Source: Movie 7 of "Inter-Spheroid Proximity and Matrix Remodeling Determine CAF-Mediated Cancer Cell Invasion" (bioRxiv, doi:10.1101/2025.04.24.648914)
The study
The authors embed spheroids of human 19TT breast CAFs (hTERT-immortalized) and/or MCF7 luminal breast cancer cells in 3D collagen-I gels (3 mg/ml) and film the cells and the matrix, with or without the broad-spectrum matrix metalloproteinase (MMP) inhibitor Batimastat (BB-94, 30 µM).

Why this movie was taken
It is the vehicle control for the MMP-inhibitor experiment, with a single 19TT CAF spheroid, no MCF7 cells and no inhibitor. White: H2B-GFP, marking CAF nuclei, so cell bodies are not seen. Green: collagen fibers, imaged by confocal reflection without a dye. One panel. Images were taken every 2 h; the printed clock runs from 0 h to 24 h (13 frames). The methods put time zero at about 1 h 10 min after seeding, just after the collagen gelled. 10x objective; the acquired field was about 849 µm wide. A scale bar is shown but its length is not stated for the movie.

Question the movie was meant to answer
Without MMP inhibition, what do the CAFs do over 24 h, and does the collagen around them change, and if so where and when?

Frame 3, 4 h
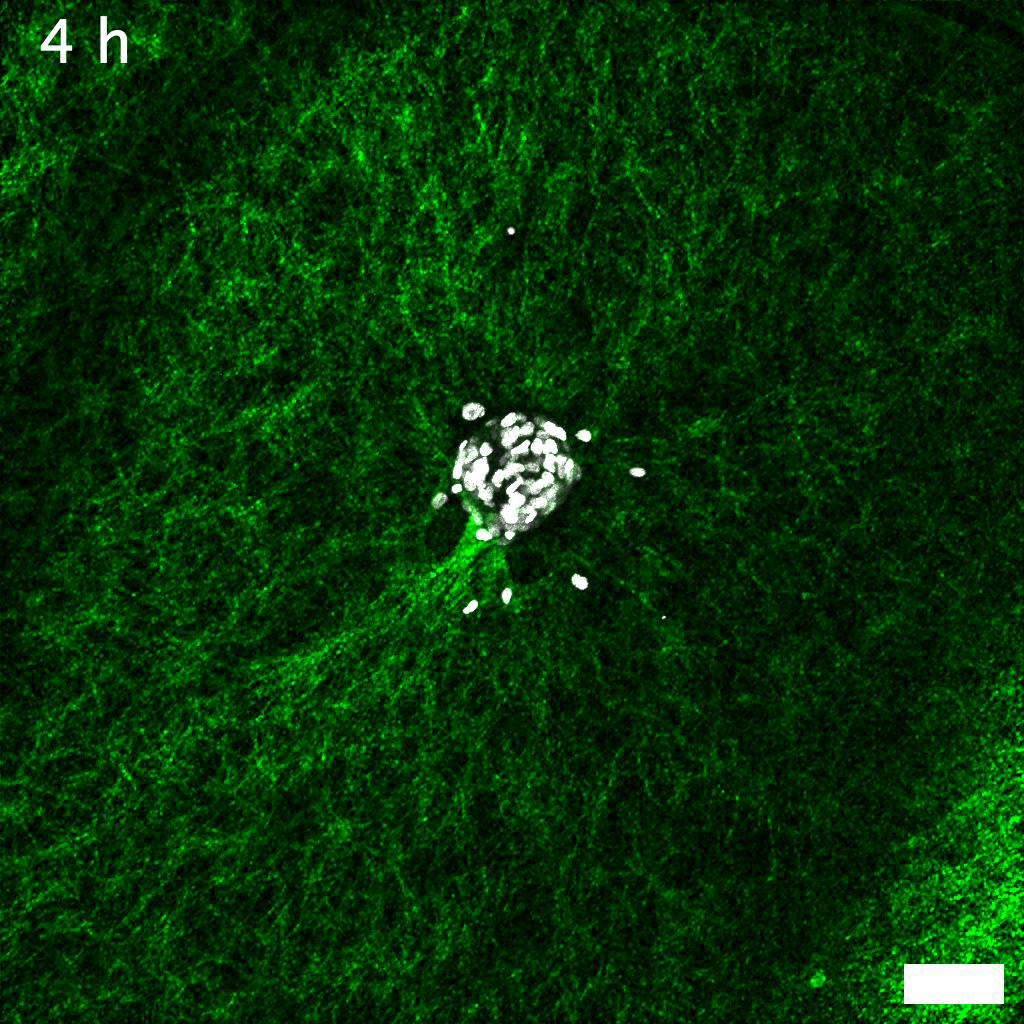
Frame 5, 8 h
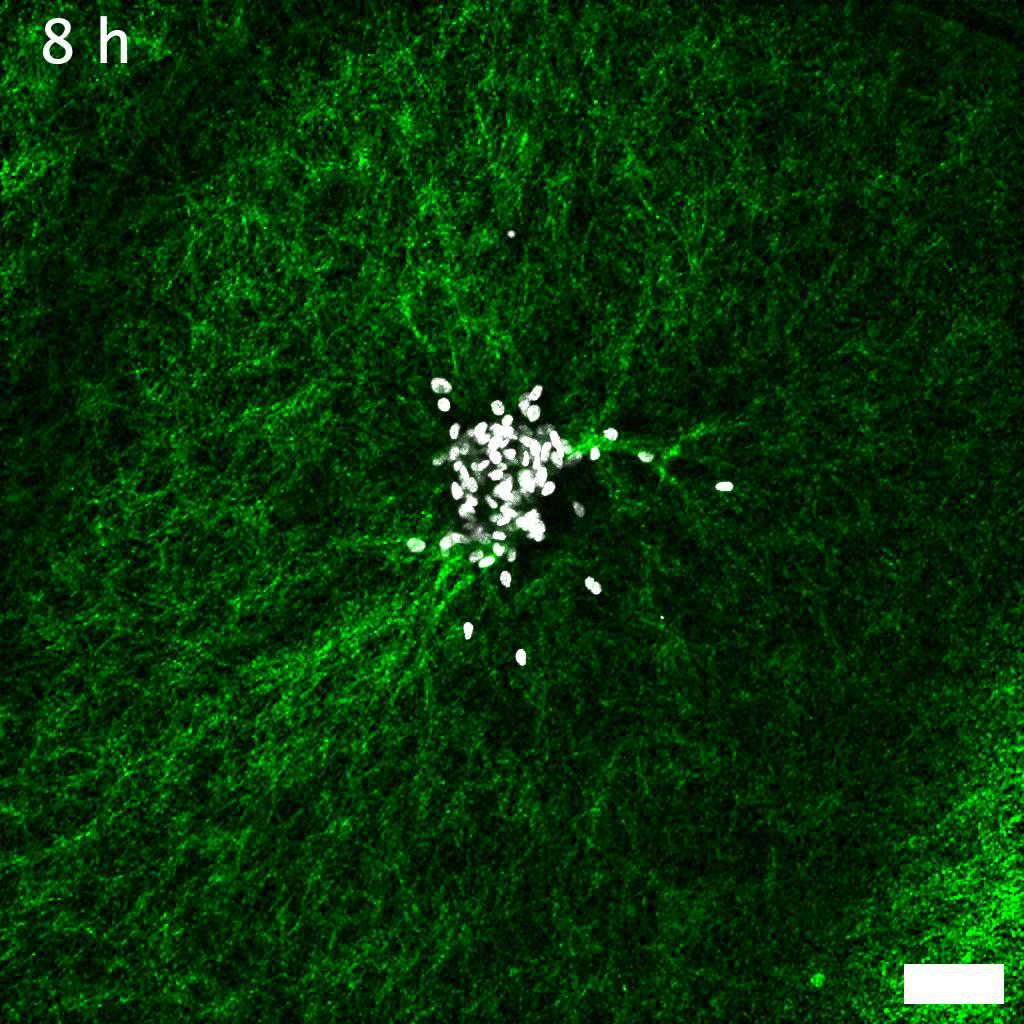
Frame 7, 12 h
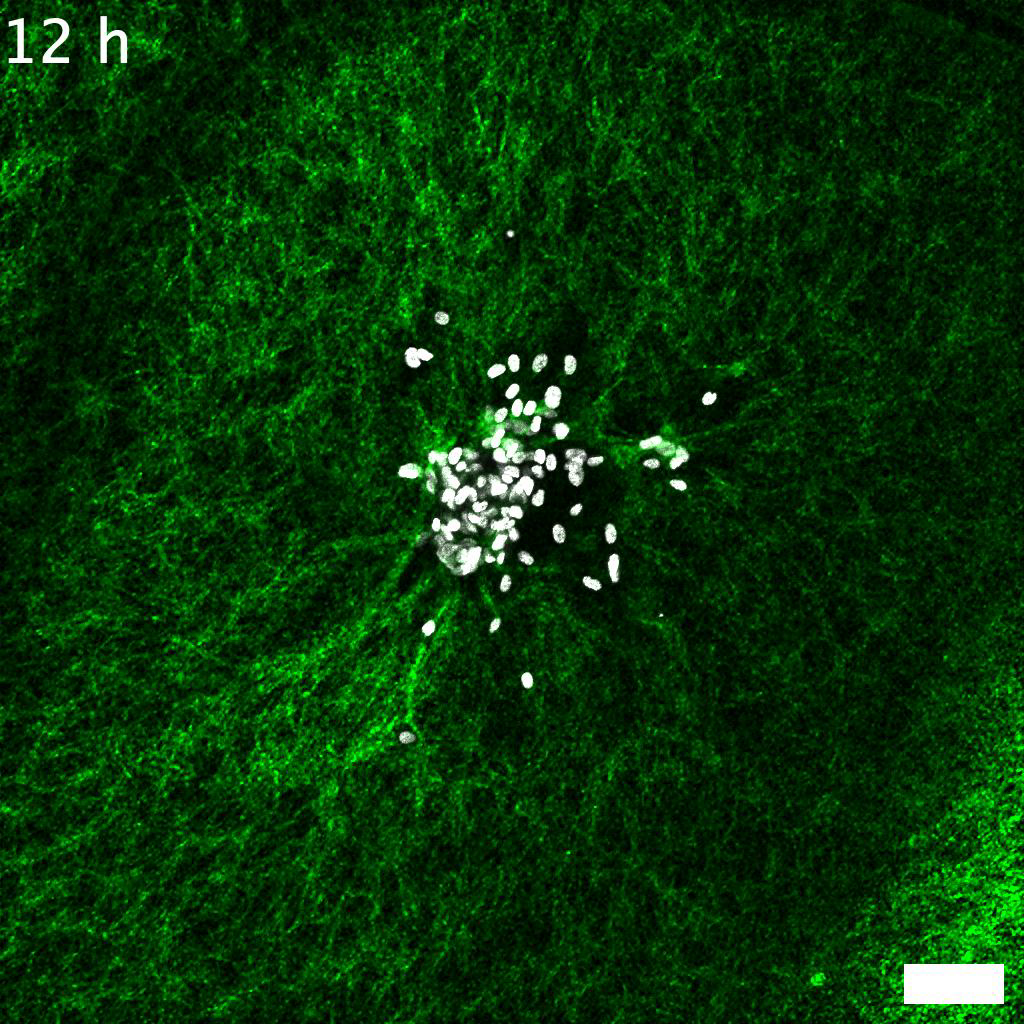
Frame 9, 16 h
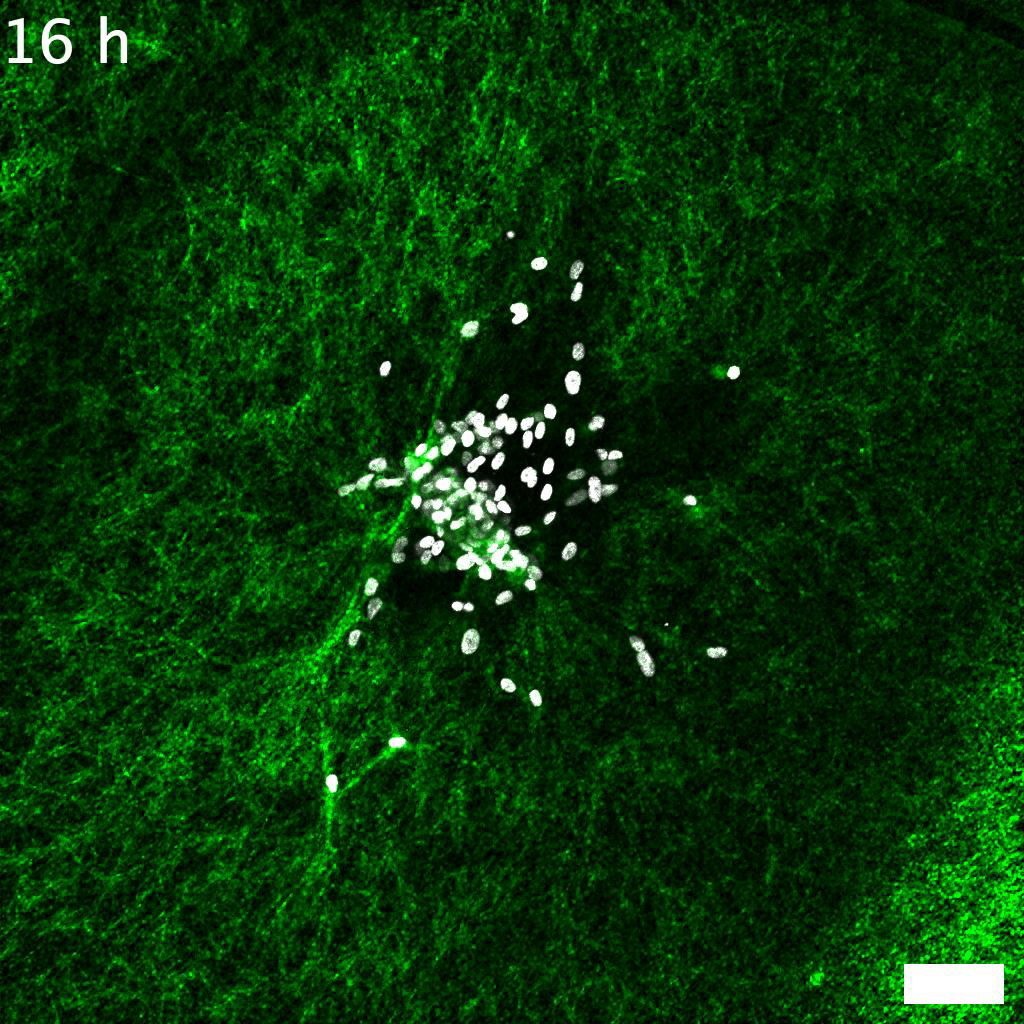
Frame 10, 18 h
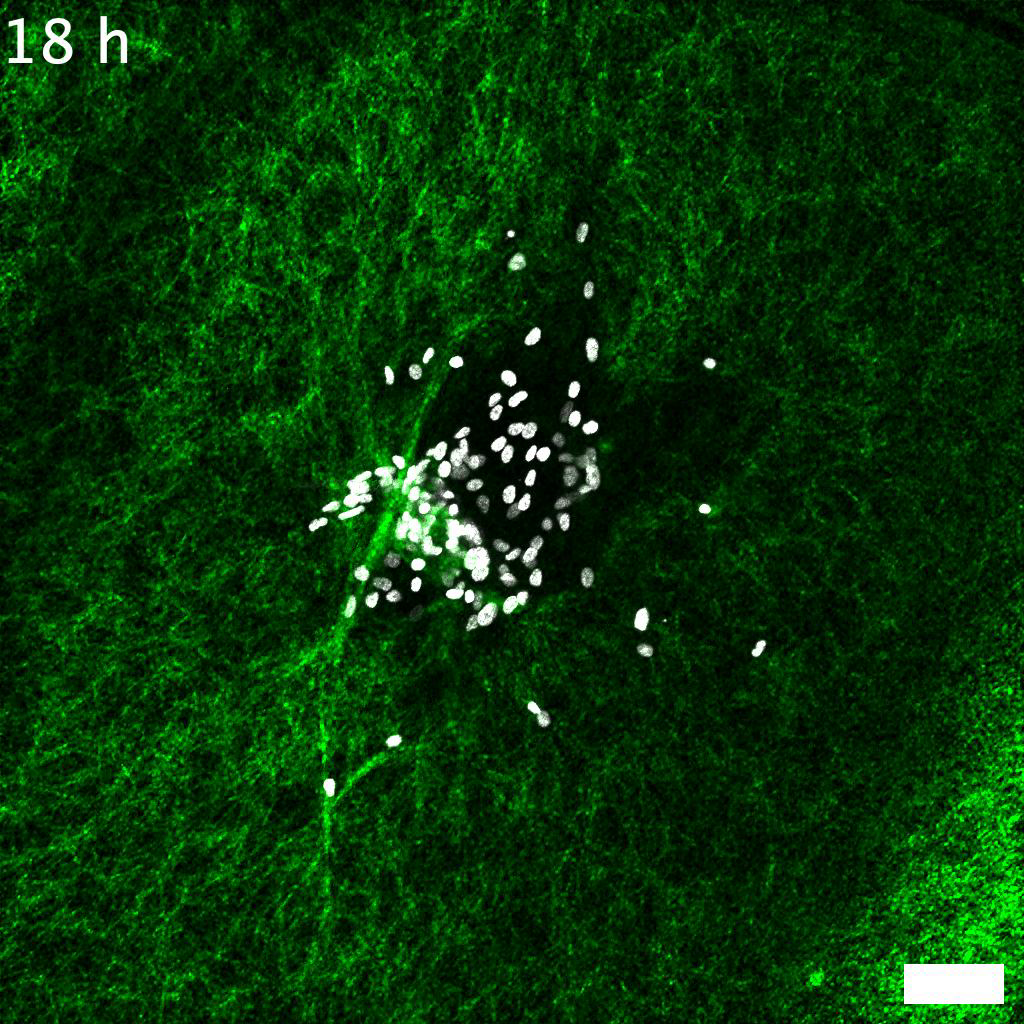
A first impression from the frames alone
Anchoring collagen changes from radial to circumferential, the reverse of the usual tumor-border order. Frames: at 4-8 h the dense fibers run radially from the spheroid border. By 16-18 h the dominant cable runs across that direction and skirts the cell mass, and by 20-24 h fibers also sweep along the cavity rim. Established knowledge: tumor-associated collagen signatures are usually described as going from fibers parallel to the border to perpendicular ones as invasion begins. Here CAFs make radial tracks first and a tangential wall later. Inference: once the base of the bundle opens and the opposite side empties, pulling by many cells may load the remaining collagen as a hoop. This could turn an exit route into a partial barrier.

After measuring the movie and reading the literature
Collagen switches from spokes to one-sided cavity wall
In 2 of 3 untreated films where fibroblasts opened a large hole in collagen, fibers that had pointed at the fibroblast cluster later ran along part of the hole's edge; in the film studied this was one side only, and the cause is untested.

The switch is seen in 2 of 3 untreated movies with a large cavity; its cause is untested, because no force, depth or myosin data exist here.

In Movie 7 the fibroblasts first turn collagen into spokes. Order about the spheroid centre rises from +0.11 at 0 h to +0.21 at 10 h, and to +0.41 in the south-west bundle. From 14-18 h a collagen-poor cavity opens where the spheroid sat, and the dense cell mass moves about 130 um to its south-west edge. Order about the original centre reverses, to -0.23 overall and -0.53 in the west at 24 h. At the final rim, fibres that were slightly radial at 0-8 h become rim-parallel by 22-24 h (-0.36, -0.57). Painting the same hole on early frames does not imitate this.

Several measurements go against the first reading. The wall is one-sided: only the west rim is strongly tangential (-0.45), the rest +0.01 to -0.19. Relative to the border of the moved mass there is no lasting switch: fibres 30-80 px out are radial at 8 h (+0.22), less so at 18 h (+0.06), and radial again at 24 h (+0.31). Objects beyond the cable rise from 1 to 5, a coarse count that gives the barrier idea no support but does not prove crossing.

Movie 3 repeats the reversal at 18-20 h (+0.15 to -0.20), after its outline was redone. Movie 2 has a large void but only a weak late rim. Movie 4 (the only other untreated fibroblast-alone film), Movie 6 with Batimastat and Movie 5 with tumour cells alone show no switch. Cavity opening is thus a correlate, and MMP dependence rests on one film. My inferred account is that the mass moves onto the collagen that remains and gathers it into a cord; fibres arriving from another depth remain possible (Fig. S3 caption).

The paper reports the radial phase, then degradation. Fig. 3B shows the radial peak gone at 24 h but no tangential peak; Fig. 4A prints the 24 h cable of this spheroid without comment. The nearest paper opened, PMC1781458, describes parallel and then perpendicular fibres at tumour borders, so 'reverse order' is only an analogy for a fibroblast ball beside a hole. My searches, limited to openly licensed papers, found no account of this sequence.

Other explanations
1. Hoop tension makes a circumferential wall (about 10%). For: strong west rim. Against: rest of rim +0.01 to -0.19; fibres radial to the mass at 30-80 px at 24 h. Tension not measured.
2. Change of reference only, fibres not turning (about 10%). For: the sign depends on the centre chosen. Against: fixed-place orientation and coherence change.
3. Fibres from another depth entering the section (about 20%). For: the Fig. S3 caption says CAFs move fibres between focal planes. Against: strands can be followed joining over frames. Not excluded without z-stacks.
4. Edge or nuclear-bleed artefact (under 5%): painted-void control negative.
5. Exit barrier: not supported. Objects west of the cable: 1, 1, 1, 3, 3, 5, 5 from 12 to 24 h, a coarse count with merged nuclei and no tracks, so actual crossing and slowing are both untested.

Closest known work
Nearest opened: PMC1781458, TACS-2 (parallel to border) and TACS-3 (normal to border, at invasion), a proposed TACS-2 to -3 transition, and radial fibres made by explants. Same: radial fibres at exit. Differs: tumour borders; no cavity and no later tangential phase in passages read.
PMC8887745 (opened): tangential or radial fibres made by flow; invasion follows fibres. Differs: not cell-made; says cell contraction gives only radial alignment.
PMC9936192 (opened, passages): CAF spheroids densify collagen over time; no such switch in passages read.
Not opened, abstract openings only: PMC5206731, PMC10618488, PMC10753497, PMC7192581.
Left as new: a time-resolved, one-sided rim-parallel phase after the radial phase, tied in time to void opening, in 2 of 3 large-void movies.

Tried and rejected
Edge artefact (painted void, rejected). Stage drift (rejected). Tangential fibres already at the rim at 0-8 h (rejected: +0.06 to +0.11). Full hoop (rejected: west only). Switch relative to the present mass border (only a brief fall at 16-20 h). First Movie 3 outline was ragged and gave near-zero values, -0.01 to -0.05 at 28 h; it was redone with a smoother threshold, convex hull and the side away from MCF7, so the Movie 3 repeat depends on that outline and on the side chosen. Flow tracers and the crossing count are indicative only.

